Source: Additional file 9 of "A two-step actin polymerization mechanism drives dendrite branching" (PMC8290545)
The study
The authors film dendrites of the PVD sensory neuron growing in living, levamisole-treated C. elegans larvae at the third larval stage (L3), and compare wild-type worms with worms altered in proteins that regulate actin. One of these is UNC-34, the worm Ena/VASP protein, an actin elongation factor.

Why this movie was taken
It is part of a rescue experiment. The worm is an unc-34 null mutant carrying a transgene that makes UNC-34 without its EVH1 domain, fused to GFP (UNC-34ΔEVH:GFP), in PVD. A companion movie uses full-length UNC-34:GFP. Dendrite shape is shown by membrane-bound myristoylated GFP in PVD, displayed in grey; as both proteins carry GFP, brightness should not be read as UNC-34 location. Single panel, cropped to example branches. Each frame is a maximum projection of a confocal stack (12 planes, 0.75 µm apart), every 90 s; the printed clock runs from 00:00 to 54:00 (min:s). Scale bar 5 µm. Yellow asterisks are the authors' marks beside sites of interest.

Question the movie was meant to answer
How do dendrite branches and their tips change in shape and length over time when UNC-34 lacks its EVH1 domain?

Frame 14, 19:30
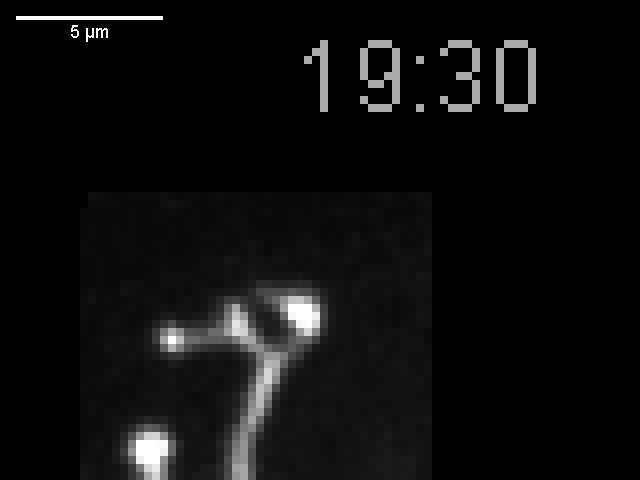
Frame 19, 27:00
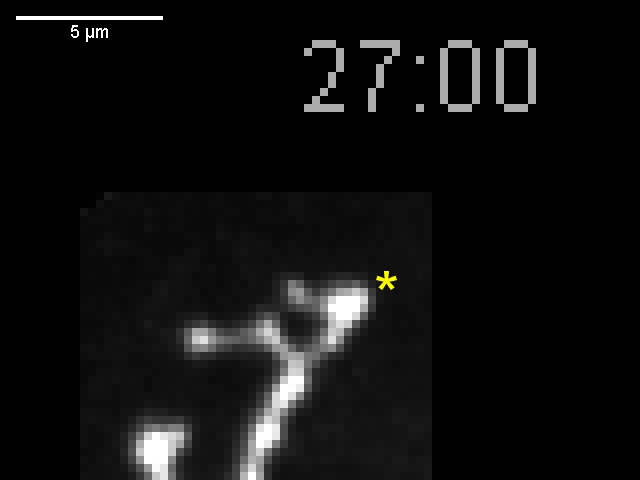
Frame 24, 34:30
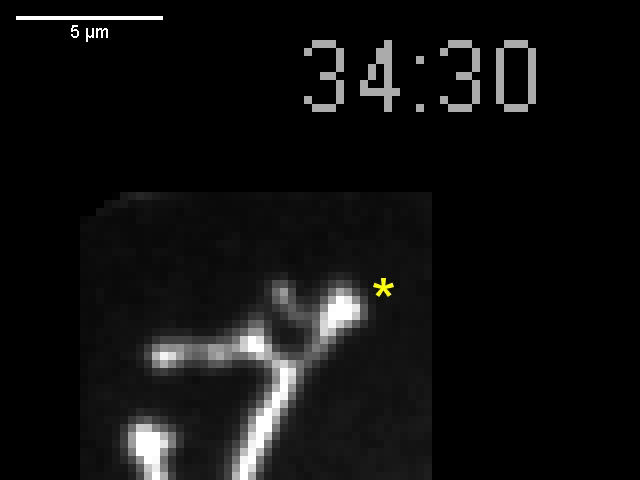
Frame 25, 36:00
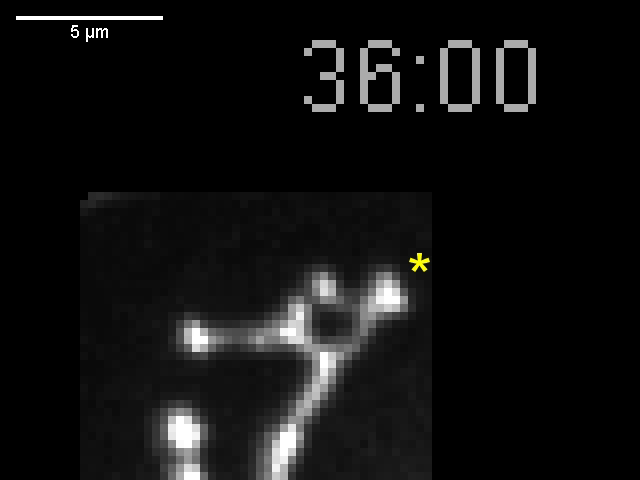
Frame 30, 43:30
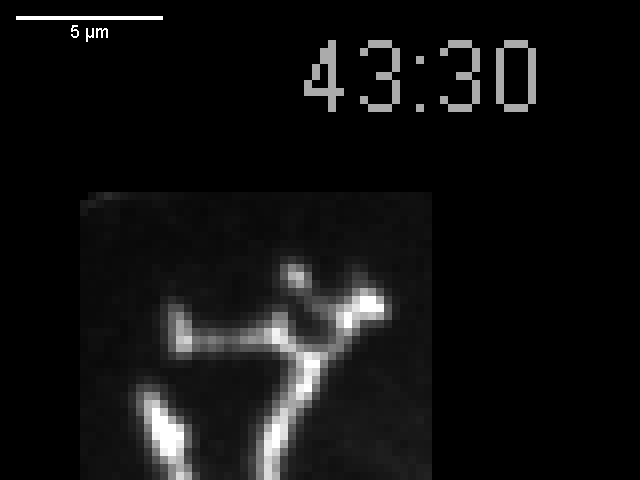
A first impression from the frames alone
Each filling of the bend precedes a growth step of the same arm, at roughly 12–13 min spacing. Frames: the bend swells or fills at 16:30, 30:00 and 42:00. Each time the arm's end then changes within one or two intervals: it lengthens by 19:30, a bright mass moves to the outer arm at 31:30 and the arm is longer by 33:00, and the right-angled process is clear at 43:30. The notes treat these as repeated budding and as stepwise growth, but not as one coupled cycle. Inference: the bend may act as a relay that collects membrane, cytoplasm or an actin wave and releases it outward. From 30:00 to 31:30 the bulk moves on the order of 1 µm per minute, slower than typical single-vesicle motor transport, so a travelling actin-membrane wave or bulk flow fits better. Only three events were seen, and at 42:00 the tip may already have begun to rise.

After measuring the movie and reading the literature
Dendrite bulges fill, but do not time growth
In one worm sensory dendrite, a bend in a side branch briefly fills twice; once a bright bulge then appears farther out and the branch lengthens, but the other time most growth came first, so the film shows no growth cycle, only bulges of a kind already known in growing dendrites.

The test that would settle this claim, fast imaging of an actin marker in many arms, cannot be run on these files. The test that can be run, whether bend filling predicts growth, came out against it, though with little power.

The first reader saw a bend in one arm of a PVD dendrite fill three times, each time before that arm grew, and proposed a relay releasing material outward every 12-13 minutes.

Two of the three fillings are real. The bend brightens about 1.4-1.5 times at 16:30 and 30:00. At 42:00 it is ordinary; a faint mass lies just outside it. Two fills give one interval, not a rhythm.

Only the filling at 30:00 behaves as described. One frame later the bend is dimmer and a bright mass lies 1.6 µm farther out; by 34:30-36:00 a peak is at the tip, and the arm has gained about 0.9 µm. With 90 s frames this may be one moving mass or separate swellings. The arm's total signal also rose, and the other arm dimmed just before, so the bend was not a closed store. At 16:30 most growth came before the filling, and growth afterwards was average. Arm and shaft both dimmed as the bend filled, so its source is unclear. The upright process at 43:30 grows without a filled bend.

Across the movie, growth after filling is no larger than at other times (p = 0.15 for the three named frames, 0.29 for the two real fills). Bend brightness does not lead growth; it follows it by two or three frames. The same measurement does find outer-arm brightness rising with lengthening. In the wild-type movie, mid-arm swellings also fail to predict tip growth.

The source paper reports and plots that swellings come just before local branching or extension, shows F-actin in them, and finds them unchanged in number in this rescue. Its Fig. 6C appears to show this same branch, but only the late part, after both fills. I found no relay or cycle there. The closest precedent is actin blobs in fly dendrites: similar speed, both directions, and direction does not dictate tip extension. Studies of actin waves in cultured neurons disagree on whether they boost growth.

Conclusion: ordinary swellings, one of them followed by growth. Seen: brightness, position and length in one arm. Untested: actin content, cause, and any other deltaEVH branch.

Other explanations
Bend as a cyclic relay: one event of three fits; 42:00 has no fill; statistics null. About 7%.
Travelling actin-membrane wave or bulk flow in the 30:00 event only: fits about 1.1 µm/min, but 90 s sampling cannot separate one moving mass from separate local swellings. About 35%, as a description of that event (overlaps the best explanation).
Focus, tilt or drift: background flat and whole-field signal steady around 30:00 (34961, 34516, 34709), so no global jump; local tilt and saturation not excluded. About 10%.
UNC-34deltaEVH:GFP gathering instead of membrane: same channel, cannot be separated. About 7%.

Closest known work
PMC6168249 (opened, passages), nearest: actin blobs in Drosophila class IV dendrites move both ways, most at 0.9-1.9 µm/min, stall at future branch sites; direction does not dictate tip extension. Same: speed and slow moving masses in dendrites. Differs: fly, F-actin label.
PMC8290545 (source, opened): swellings precede local branching or extension in PVD. Differs: they act where they form.
PMC4805541 (opened, passages): actin waves, 2-3 µm/min, widen neurites and precede growth spurts; cultured neurons.
PMC5741660 (opened, passages): actin waves do not boost outgrowth and the tip retracts as one arrives.
PMC12516318 and PMC6605669: abstracts only.
Left as new: at most one possible moving membrane swelling in a PVD branch with UNC-34 lacking EVH1.

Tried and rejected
Path-traced length failed where the thin upright process dims (frame 32); replaced by geodesic reach. Lengths after frame 33 vary by up to 1 µm and were left out of growth tests; lag tests repeated on frames 8-31. Many lags were tested on a short series, so the negative-lag correlations do not prove that growth causes filling. My first draft said the 16:30 signal gathered inward from the arm; the compartment check shows the shaft dimmed too, so I withdrew that. I also withdrew an inward-moving wild-type mass: peak tracking can swap neighbouring spots. Not possible with these files: 5-10 s imaging, an actin or cytosolic marker, many arms per genotype.

